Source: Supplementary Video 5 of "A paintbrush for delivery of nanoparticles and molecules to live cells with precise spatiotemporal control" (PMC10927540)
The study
The authors present μkiss, a pair of glass micropipettes, one injecting and one aspirating, which confines a tiny flow of reagent so that it touches only a chosen micrometre-sized part of a live cell. They test it for delivering small molecules and nanoparticles.

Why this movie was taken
It applies the method to cells in contact with each other. COS-7 cells express mEmerald-Lifeact, which labels filamentous actin (confocal fluorescence, shown as dark signal on a light background). Latrunculin-A (20 μM), a membrane-permeable toxin that binds actin monomers, is given only to the right-hand cell; the red dashed outline appears to mark the application zone. Red text gives the delivery status ("OFF" in the last frame). Single panel. The printed clock runs from 0 to 100 s and the printed scale bar is 2 µm; both are uncertain, because the paper describes about 25 min of treatment and uses 10 µm bars for similar views. Some brightness fluctuation comes from slight focus drift.

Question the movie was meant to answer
How do the actin network and shape of the targeted cell, its neighbour and the boundary between them behave when the drug is applied locally to one cell?

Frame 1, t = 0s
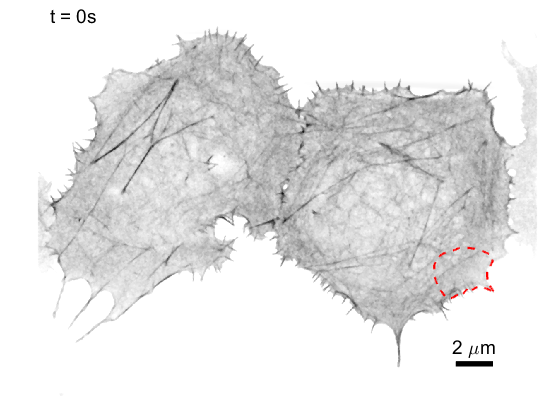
Two COS-7 cells, spread flat and touching, hold their shapes with actin networks that constantly turn over: filaments add ATP-actin monomers at barbed ends and lose subunits elsewhere, aided by cofilin. Lifeact shows these networks intact in both cells. Straight bundles, probably contractile stress fibres, cross each cell over a finer cortical mesh, and short filopodia-like spikes fringe the free edges. The concave margins between tapered points, with long thin processes at the lower corners, suggest edges under tension between adhesion sites; the processes may be retraction fibres. Where the cells meet, actin gathers in a broken line of dense spots, and some bundles end there, probably at cadherin-type adhesions that let each cell pull on the other. The contact is not perfectly sealed: it already holds one tiny pore, and the targeted cell's contact with a third cell on its far side holds a few.

Latrunculin-A will test this balance. By binding monomers, it starves filament growth while disassembly continues, so fast-turnover mesh should be lost before stable bundles. The application zone covers only the right cell's outer corner, far from the junction. Drug and drug-bound actin could diffuse through that cell's cytoplasm, so the question is whether actin loss stays local, spreads through the cell, or mechanically affects the neighbour. At present the corner still has faint mesh, a dense rim and edge spikes, and no damage is evident: this is the baseline.

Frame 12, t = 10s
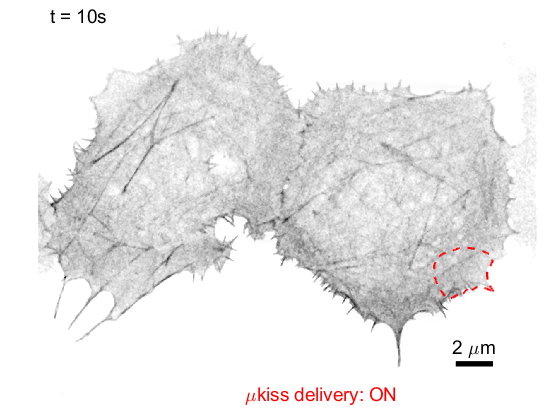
Latrunculin-A delivery has only just begun, appearing as ON at about 8 s, and the targeted cell shows no clear response yet. Within the application zone, the faint mesh, dense rim and edge spikes persist and the margin has not retracted. This lag is expected, because the drug must cross the membrane and bind free actin monomers before existing filaments shrink through their own turnover.

The stress-fibre-like bundles keep their positions in both cells. The line of the junction has not moved and its single tiny pore, present at baseline, has not grown, so pulling forces across the contact are probably still balanced. Actin looks fainter over the upper parts of both cells and along the contact, while Lifeact signal rises along the lower margins of both, including around the targeted cell's tapered process. Because the untreated neighbour changes in the same way, and the rise began before delivery, focal tilt explains both better than depolymerisation or remodelling.

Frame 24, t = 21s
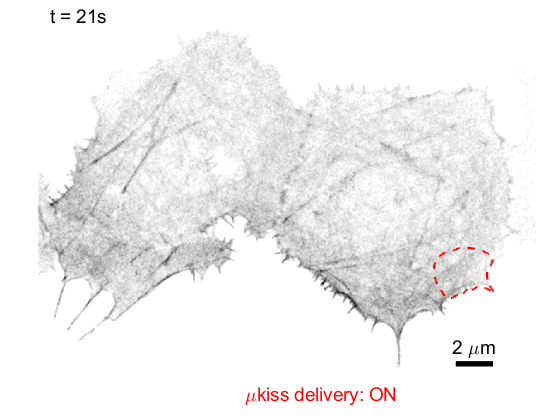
The targeted cell still keeps its main framework, and no change specific to it is certain yet. Cortical actin along its lower margin, between the junction and the tapered process, looks denser from about 16 s, but the neighbour's lower margin brightens by a similar 15–25% while the upper parts of both cells fade. A tilt of the focal plane therefore explains most of this, including the loss of fine mesh detail between the bundles and the abrupt fading at 21 s.

The treated corner is the one place that does not follow. From about 15 s its dense rim and short spikes weaken while the lower margin next to it brightens, as expected if latrunculin removes fast-turnover edge actin first where it enters. This remains tentative, because the tilt also dims that side of the field, and the targeted cell's upper margin lags the neighbour's by a similar amount. The corner has not retracted, the main bundles hold, and the junction keeps its position and its single small pore, so no mechanical effect on the neighbour is evident.

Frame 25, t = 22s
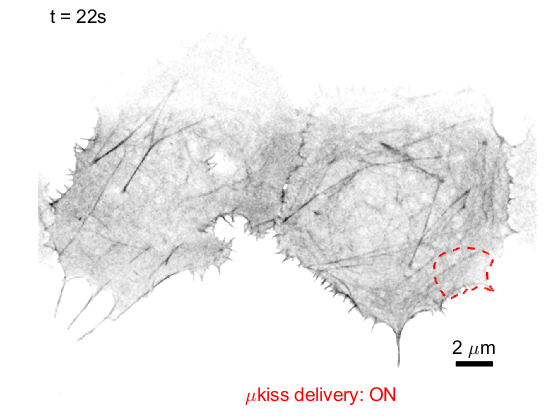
The targeted cell still holds its framework of bundles after about 14 s of delivery on the printed clock. Its long bundles reappear sharply in their earlier positions, including those anchored at the lower end of the junction, with fine filaments between them. Bundles in the untreated neighbour sharpen at the same moment, so refocusing explains this better than reassembly, and the interior has lost little actin.

Fine oblique filaments cross the application zone and its margin has not clearly retracted, but the dense rim and short spikes seen there at about 10–14 s remain weak. Actin fades abruptly across the upper parts of both cells, in the same proportion at each height, which points to focus and not to depolymerisation; with focus this uneven, the weak rim cannot yet be called drug-induced loss. The junction again shows dense actin spots around the same tiny gap present before delivery, and the cells otherwise stay joined.

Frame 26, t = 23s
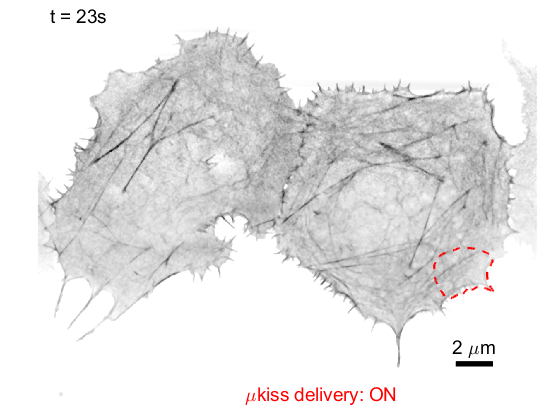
The targeted cell shows its first convincing actin loss, confined to its margin. The upper lamellae of both cells, faded a moment ago, return within one frame with their mesh, spikes and long bundles, far too completely for regrowth, so that fade was focal. With the neighbour back close to its starting signal, the targeted cell's interior is also unchanged, but its lower margin and treated corner remain about a fifth weaker than the neighbour's matching edge, relative to baseline. The corner's dense rim has gone and its spikes are short. Fast-turnover actin at the edge is the pool expected to go first when latrunculin captures monomers. The loss already reaches the lower margin outside the application zone, so drug or drug-bound actin has probably spread inside the cell.

The long bundles, including one spanning from the upper free edge toward the junction, and the oblique filaments in the zone persist. The junction can be followed along its whole length as a chain of dense actin spots; its line has not moved and its original small gap has not widened, so pull across it probably still balances.

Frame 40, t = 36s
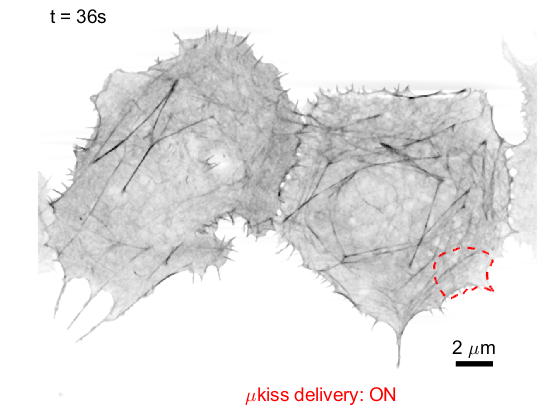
The targeted cell is now losing actin around its whole margin while its interior keeps it. Relative to the neighbour's edge, Lifeact in its marginal band falls from about 90% of baseline at 23 s to about 60% by 36 s, all round the free edge and not only in the treated corner, whereas its interior tracks the neighbour's. Latrunculin, or actin bound to it, has probably spread through the cytoplasm and removed the fast-turnover edge network first.

Bundles respond mechanically. From about 24–26 s the long bundle linking the upper free edge to the junction lets go of that edge, and its freed end draws steadily toward the junction; the lower bundle's end draws inward to a node joined by a second filament. Slow shortening suggests myosin pulling against failing anchors.

The junction line, still until about 25 s, now bows toward the neighbour, and its single pore becomes a row of small openings. Contact lines move when the two cells' pulls no longer match (PMC4457789), so the neighbour is probably out-pulling a weakened cortex. It keeps its main bundles but loses a short one at the junction's lower end. Oblique filaments persist in the application zone.

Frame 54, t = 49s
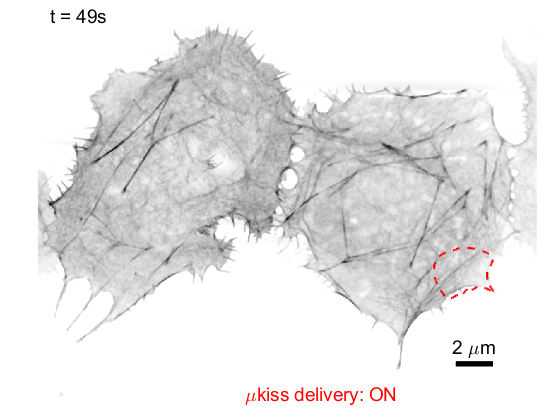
The targeted cell keeps losing actin from its margin while its thicker bundles survive, the order expected when latrunculin blocks regrowth. Its marginal band falls to about half the neighbour's, equally in the treated corner and on the opposite edge, which favours spread through the cytoplasm. Between its bundles the cortex turns smoother and a thin central filament disappears, yet total interior signal still matches the neighbour's; Lifeact also binds monomers (PMC7717565), so some may no longer be filament. The bundle freed from the upper edge keeps shortening until only a stub remains near the upper junction, and a curved bundle straightens, so the surviving network is still under tension.

The junction is now opening. From about 43 s its gaps grow into round holes, their open area rising roughly eightfold by 49 s, separated by thin actin-rich bridges; adhesion persists at points while the cortex between recoils. The upper free edge near the junction scallops likewise, the far contact opens, and by 49 s the lower edge beside the junction has pulled back into a notch, leaving thin strands. The neighbour keeps its mesh and bundles, but the junction line shifts further toward it, about 10 pixels in some 220 since delivery took effect. The diagonal bundle in the application zone persists.

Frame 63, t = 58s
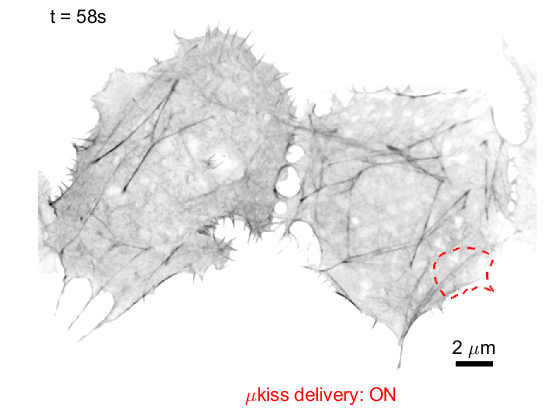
The targeted cell is now withdrawing from the junction. The notch in its lower edge beside the contact deepens within a few frames, to about 52 s, into a smooth concave arc, leaving thin branching strands that are probably retraction fibres still held at old adhesions. A weakened cortex would give way like this between anchors, with residual tension rounding the edge.

From about 54 s, the long bundle that ended at the lower junction pulls its tip inward, so this anchor has slipped or let go. The bundle shortens over several frames instead of snapping back, which suits myosin contraction or gradual slippage better than pure elastic recoil. The junction holes roughly triple in open area, though actin-rich bridges still join the cells, and the far contact opens too.

Marginal actin in the targeted cell thins further, though some fading at 58 s affects both cells and is probably focal. The neighbour keeps its bundles, so disassembly seems confined to the treated cell, but its junctional edge is still drawn back slowly. The treated corner keeps its diagonal bundle, yet from about 55 s its tip also begins to pull back. The loaded contact therefore opens before the corner withdraws.

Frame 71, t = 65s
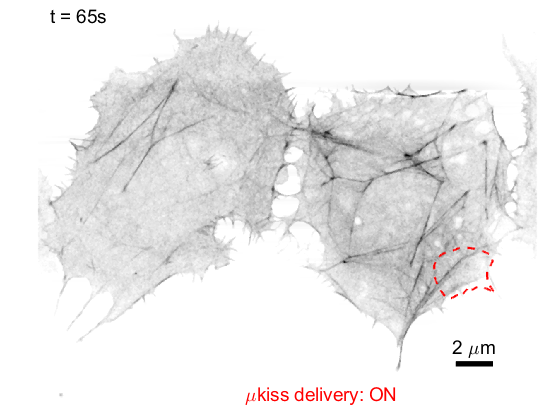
The targeted cell's surviving actin is being gathered into fewer, tighter nodes. The bundle that lost its anchor at the lower junction keeps drawing its tip inward, and a dense node in the upper part of the cell shifts away from the contact, so the network becomes a star of straight segments. Gradual movement over several frames suggests myosin is still pulling on filaments that the thinned mesh no longer holds in place. Crosslinked bundles probably persist because they turn over slowly.

The junction opens further at its lower end, where a small hole enlarges from about 61 s. The upper contact holds, with the targeted cell's long bundle still running into it, so remaining load is probably concentrated there.

The neighbour's sudden fading at 65 s is probably focal, since its bundles keep their positions; its junctional edge creeps back only slightly. In the treated corner the withdrawn tip does not recover and trails a thin strand to its old position, but the diagonal bundle persists and most of the corner is still occupied.

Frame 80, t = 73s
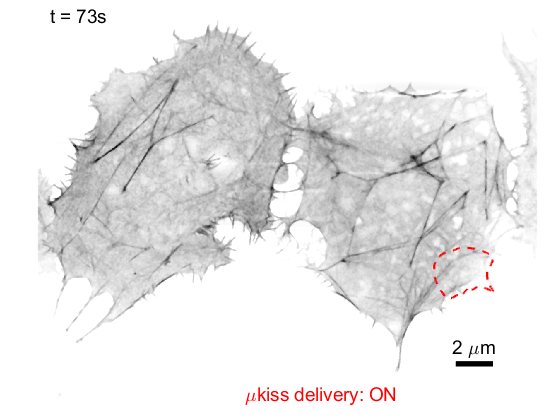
The targeted cell keeps pulling its surviving actin inward, and its framework is now starting to lose definition as well. The tip of the bundle that released from the lower junction draws further in, and the large central node shifts slightly away from the contact, so myosin is probably still shortening the network. The long bundle running to the upper junction becomes fainter and more diffuse, and so do the bundles in the treated corner, including the diagonal one noted earlier as persisting. With regrowth blocked, even slow-turnover bundles should eventually thin, but their fading coincides with brightening in the neighbour, so focal tilt may contribute.

The neighbour's bundles sharpen in their old positions and its fringing spikes remain, supporting the view that its fading at 65 s was focal. Pale round spots become clearer in both cells, so they are more likely organelles excluding actin than drug-made holes. The junction holes widen slightly, but thin actin-rich bridges still hold.

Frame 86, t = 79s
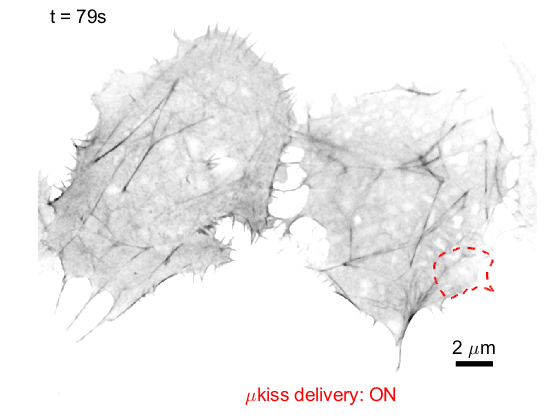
The targeted cell keeps withdrawing from the contact while its contractile framework tightens. Its side of the junction holes recedes gradually, most clearly at the lowest hole, and the thin actin-rich bridges lengthen without visibly breaking. Adhesion therefore seems to outlast the cortex between attachment points. Farther inside, the bundle feeding the central node becomes straighter and the node shifts slightly farther from the contact, suggesting that myosin is still shortening filaments that cannot regrow normally.

The neighbour keeps its main bundles, fringing spikes and junctional edge. A small actin-containing flap on its side of the middle hole persists throughout. This may be a lamella entering the freed space, but it hardly changes here, so active advance is not established.

The treated corner now visibly gives way: from about 76–77 s its outer margin pulls inside the application zone and rounds off, and its diagonal bundle is nearly lost. This is a change of outline, so it is not explained by the abrupt paling of the upper neighbour and the far untreated cell at 79 s, which is probably focal and does account for much of the fainter node and upper-junction bundle.

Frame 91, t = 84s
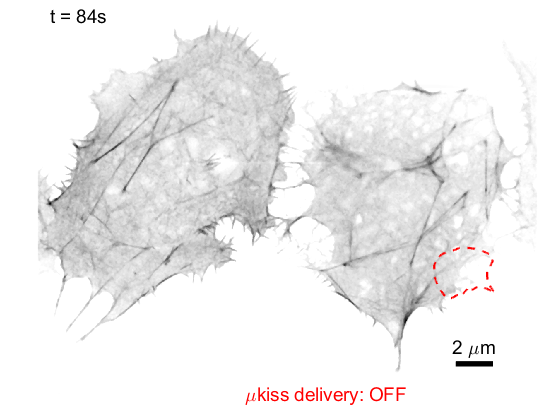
The targeted cell has now lost its last major anchor at the upper junction. Between 79 and 80 s the tip of the long bundle pulls out of the contact within one frame, then draws inward more slowly, leaving a blunt, frayed end. A fast release followed by slower shortening suggests elastic recoil of a loaded bundle, then probably myosin contraction. Load shifted from the failed lower anchor may have helped break this one. The cortex beside it recedes too, opening a new gap spanned by thin actin-containing strands, so adhesion persists only at points.

The neighbour keeps its bundles, but its upper junctional edge, slowly bowing back until now, moves away from the contact faster once the bundle lets go. That bundle was therefore probably still pulling on it.

Delivery goes OFF at 80 s, yet withdrawal continues, as expected if latrunculin remains bound inside the cell. The treated corner's retreat speeds up: its margin crosses much of the application zone between 79 and 84 s, and the loss persists as the neighbour's signal recovers at 84 s, so it is real.

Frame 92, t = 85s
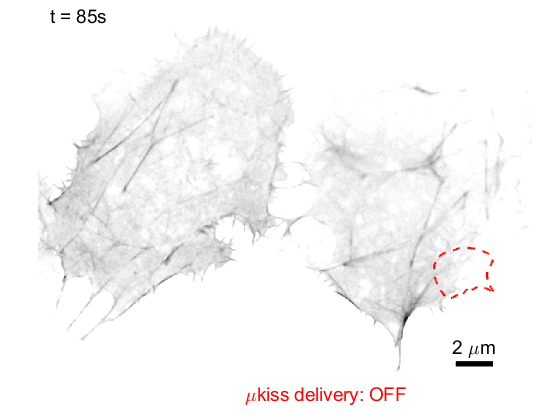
Neither cell visibly reorganises its actin in this interval. Lifeact fades at once in the targeted cell and the untreated neighbour, most strongly toward their upper parts, while bundles in both keep their positions and lengths. Latrunculin acting inside one cell could not thin both networks within a single frame, so this is focal loss and not depolymerisation.

The targeted cell's frayed bundle end, released from the upper junction, and its central node stay where they were. The fast recoil after that anchor failed is therefore over, and any further shortening is too slow to see in one step. Bundles still converge on the lower tapered process, probably one of the cell's main remaining adhesions. The bridges across the middle junction hole persist; the fainter strands above it are nearly lost from view, but this does not show that they broke. Further retreat of the treated corner cannot be judged in this faded view.

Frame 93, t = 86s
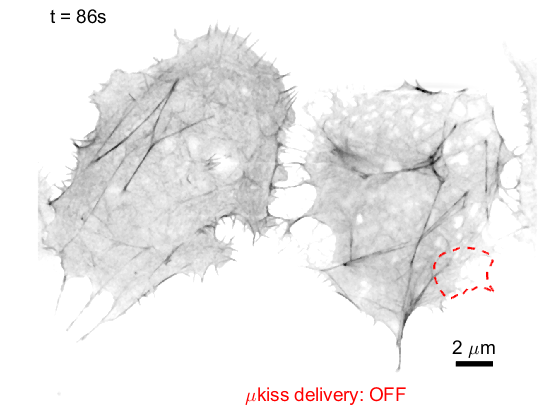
The targeted cell still has a connected contractile framework, even though its mesh is thinned and its margins are withdrawn. As focus returns, its central node, the bundles leading from it and the frayed end released from the upper junction all appear sharply in their 85 s positions. Filaments blocked by latrunculin could not regrow in one frame, so the loss of definition noted at 73 s was largely focal.

Along the upper junction, many fine, roughly parallel strands still join the cells, so those that faded at 85 s had not broken. They are probably retraction fibres held at surviving adhesions, and similar strands span the contact with the far cell. The neighbour keeps its dense junctional edge and spikes.

Much of the application zone stays empty despite the sharper focus, which strengthens the case for real retreat there. Pale round spots crowd the targeted cell's upper part more than the neighbour; organelles excluding actin remain possible, but so do openings in its weakened cortex.

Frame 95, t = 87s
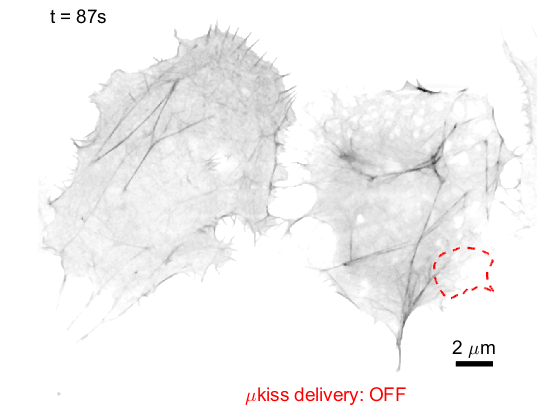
The targeted cell is still shortening the bundle that broke free of the upper junction. Its released end and the bend behind it both creep toward the central node, by similar small steps in two successive frames, while the node itself holds its place. The end also gathers into a more compact knot. This slow, steady inward movement is the phase expected after elastic recoil, probably myosin sliding filaments together within a bundle that latrunculin has not yet dismantled. Passive relaxation against a viscous cytoplasm could look similar.

The neighbour's bundles fade sharply but keep their positions and branching, and its spikes and junctional edge remain, so this is focal and gives no sign that drug has reached it. The middle bridges and many of the fine strands along the upper contact still join the cells, and the gaps barely change. Contraction inside the targeted cell therefore continues without visibly breaking its remaining attachments, including the lower tapered process, where other bundles still converge.

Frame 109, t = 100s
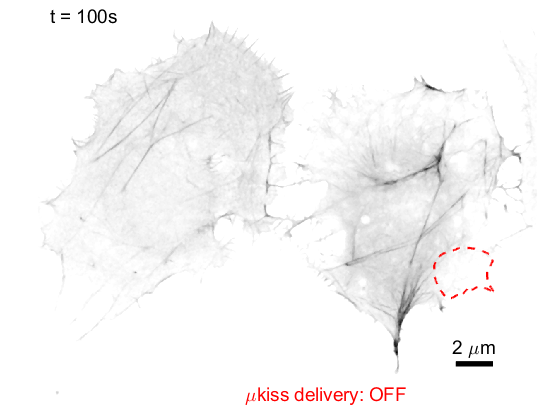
The targeted cell's free bundle has nearly finished collapsing. Its released end creeps inward from 87 to about 96 s until it merges with the bend behind it, while the central node barely moves. Fine filaments now fan out from the merged focus toward the upper edge, probably surviving cortex drawn in by myosin and aligned by tension. Actin also condenses at the base of the lower tapered process and in its shaft, mainly from about 97 s, as expected if pull is concentrating on this remaining anchor.

The upper lamella thins to sparse strands and isolated actin remnants, while bundles lower in the same cell stay sharp, so real loss probably adds to focal fading. The treated corner is almost empty. Many fine strands along the upper junction are no longer visible, and the middle hole widens as the targeted cell recedes, yet two bridges persist.

The neighbour keeps its bundles and spikes, but its freed upper junctional edge is drawn back further, to about 15% of the cell's width from its starting line, and straightens. With delivery off for about 20 s on the uncertain clock, the response has spread through the targeted cell and moved its partner's edge, without visible actin loss clearly crossing the contact.

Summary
Each COS-7 cell balances actin assembly against disassembly, and myosin pull against adhesion to substrate and neighbours. Delivery starts at about 8 s. Up to about 22 s most brightness changes are shared by both cells and are focal. At 23 s the targeted cell's lower margin and treated corner are weaker than the neighbour's edge, and by 49 s its whole marginal band is at about half, while its interior signal still matches the neighbour's, as expected if latrunculin blocks regrowth of fast-turnover edge actin. Anchors then fail in turn: a long bundle leaves the upper free edge at about 24–26 s, another slips from the lower junction from about 54 s, and the last major one releases from the upper junction between 79 and 80 s, just as delivery goes OFF. The freed bundles shorten into nodes, probably through myosin. The treated corner begins to retreat at about 55 s, gives way at 76–84 s and is almost empty by 100 s, when actin is concentrated at the lower tapered process. The neighbour keeps its main bundles. The clock is uncertain, so the sequence is more reliable than the rates.

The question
The targeted cell loses marginal actin well beyond the application zone, gathers its bundles and shrinks from its contacts. The boundary starts with one tiny pore, gains a row of small gaps by 36 s, holes with bridges from 43 s, and is nearly separated, spanned by thin strands, at 84–100 s. The neighbour keeps its actin, spikes and overall shape, but it does respond mechanically: the junction line, still until about 25 s, then bows steadily toward it, by about 8% of its width at 79 s and 15% at 100 s, faster after the upper anchor breaks. The movie answers clearly for shape, boundary and marginal actin loss before 65 s, when the neighbour serves as an in-frame control; strong focal fading near 100 s makes late actin loss less certain. Without a vehicle control, drug action is inferred.

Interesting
1. The treated corner is among the first places to lose edge actin (23 s), yet the contact across the cell opens (43–52 s) before that corner withdraws (from 55 s). Tension, rather than drug dose alone, may decide where the cortex breaks. Moderately sure; pre-treat with blebbistatin, or cut the junctional bundles by laser before delivery.

2. Actin condenses at the tapered process after the other anchors have failed, mainly from about 97 s. Load may be shifting to the last strong adhesion, or shrinkage may simply crowd the surviving filaments. The accumulation is clear, its cause uncertain; image paxillin or vinculin with traction forces, and sever the process.

3. The junction moves toward the untreated neighbour from about 25 s, before the holes grow. Contact lines are expected to move when the two cells' contractile pulls no longer match (PMC4457789), so the neighbour may be out-pulling a weakened partner; by 100 s its freed edge is straight and lined by actin. The movement is clear, its cause moderately so, since drug leakage or passive recoil is possible. Label the two cells differently, image myosin and cadherin, and compare with laser-cut junctions without drug.

